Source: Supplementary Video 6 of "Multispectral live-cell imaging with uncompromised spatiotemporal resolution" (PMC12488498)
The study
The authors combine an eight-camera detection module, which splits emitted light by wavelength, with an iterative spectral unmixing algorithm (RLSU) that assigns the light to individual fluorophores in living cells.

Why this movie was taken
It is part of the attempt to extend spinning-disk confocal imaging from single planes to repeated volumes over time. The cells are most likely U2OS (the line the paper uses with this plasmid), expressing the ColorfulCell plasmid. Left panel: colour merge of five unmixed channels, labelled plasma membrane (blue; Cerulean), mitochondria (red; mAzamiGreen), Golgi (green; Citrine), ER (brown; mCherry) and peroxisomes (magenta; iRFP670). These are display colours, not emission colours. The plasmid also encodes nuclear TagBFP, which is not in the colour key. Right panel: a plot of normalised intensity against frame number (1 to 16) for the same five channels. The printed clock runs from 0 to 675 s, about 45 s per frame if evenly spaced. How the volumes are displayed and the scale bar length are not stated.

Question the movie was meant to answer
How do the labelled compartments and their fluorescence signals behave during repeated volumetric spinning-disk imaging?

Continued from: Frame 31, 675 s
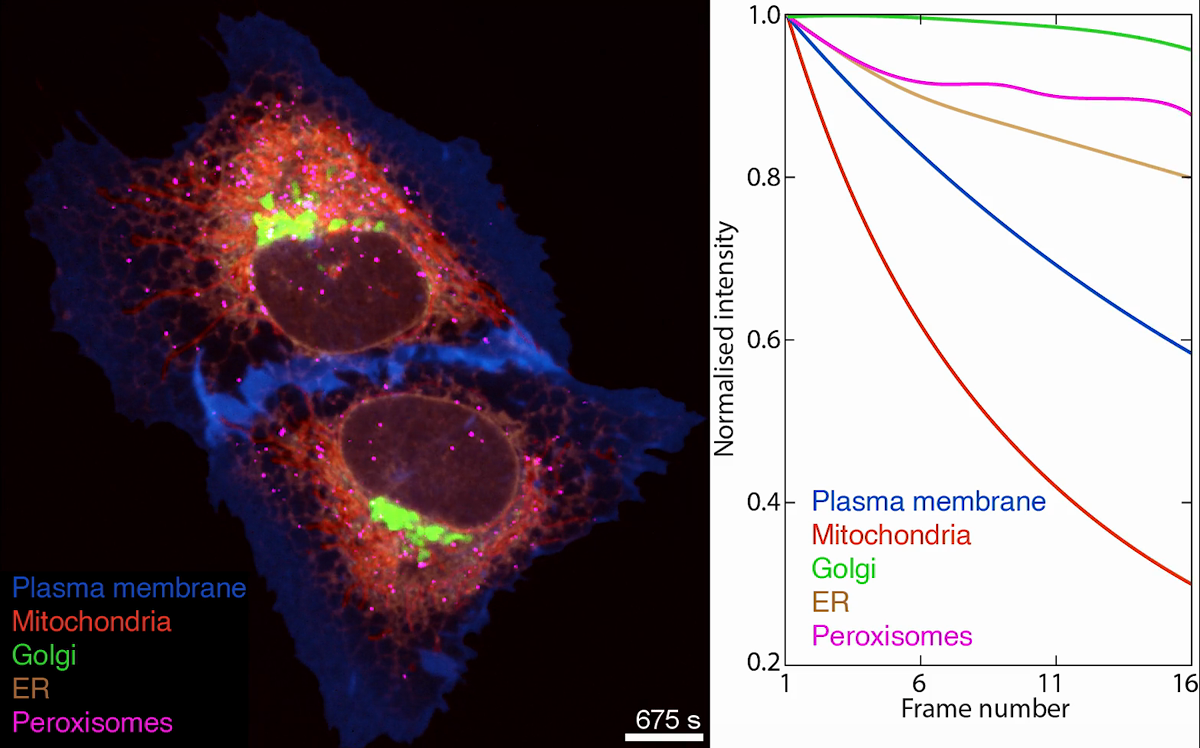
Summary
Two interphase cells, probably U2OS, maintain their overall organelle layout while making local rearrangements. The ER forms a polygonal tubule network continuous with the nuclear outline, mitochondria crowd around the nuclei and send tubules outward, the Golgi sits beside each nucleus, and peroxisomes scatter through the cytoplasm, moving least over the nuclei. A mitochondrion in the lower cell's lamella uncurls by 135 s, bends again by 270 s and stays hooked until it looks forked at 675 s, probably under microtubule motors and elastic relaxation. An upper-cell mitochondrion shortens by about an eighth of a nuclear width, and from 315 s ends in a rounded swelling. The upper cell forms a ruffle at one edge from 45 s, which moves just behind the margin and shrinks as that edge withdraws by a similar distance; the cells' combined area stays within about 0.5%. Thin Golgi connections are lost, mainly after 360 s, while both main ribbons stay in place.

Meanwhile the markers fade unequally. By 675 s, mitochondrial signal falls to 0.30, plasma membrane 0.585, ER 0.80, peroxisomes 0.88 and Golgi 0.96, most simply through fluorophore-specific bleaching. Many peripheral mitochondria are dim by then but can still be traced as tubules.

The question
The movie answers this partly. The signal behaviour is clear: the traces show distinct losses for each marker. Mitochondrial loss slows from about 10% to 6% per volume, while plasma membrane loss stays near 3.5%. The 0 and 675 s merges show that nuclei, ER, main Golgi ribbons and cell outlines survive 16 volumes without gross damage.

The cause of fading is inferred, because no less-illuminated control is shown and the traces look smoothed. The haze over the nuclei loses far more of its membrane-marker-like component than the plasma membrane trace does, so it probably includes fading nuclear TagBFP. Sampling at about 45 s misses fast organelle traffic, the volume display is unstated, and mitochondrial function is not reported. Two cells also cannot establish how typical this behaviour is.

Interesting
First, Golgi connections are remodelled in both cells. Along the upper nucleus, small elements already separate at 0 s join by 270 s and part by 540 s; the lower ribbon's far half becomes a chain of lobes from about 405 s, and its branch end looks detached at 540 s. The ribbon is known as a balance of forming and cleaving tubules (PMC9263219), but early light stress or bridges too dim to detect could also explain this. I am fairly sure of the shape changes but unsure of their cause. Varying the light dose, and testing continuity by bleaching and recovery in one lobe, would separate these.

Second, a Golgi strand extends over the upper nucleus by 90 s, thins, and breaks by about 540 s, leaving only its tip beside a mitochondrial loop. A nuclear groove could hold that tip, or it could lie above or below the nucleus in a projection. Confidence is high for the break-up and low for a groove. Optical cross-sections with a lamin label, then microtubule depolymerisation, would test trapping and anchoring.

Third, the Golgi signal plateaus before falling faster. Citrine maturation, a changing Golgi environment or crosstalk from fading markers could offset bleaching. Confidence in a biological cause is low. Citrine-only cells, with raw traces and translation blocked, would help distinguish these.

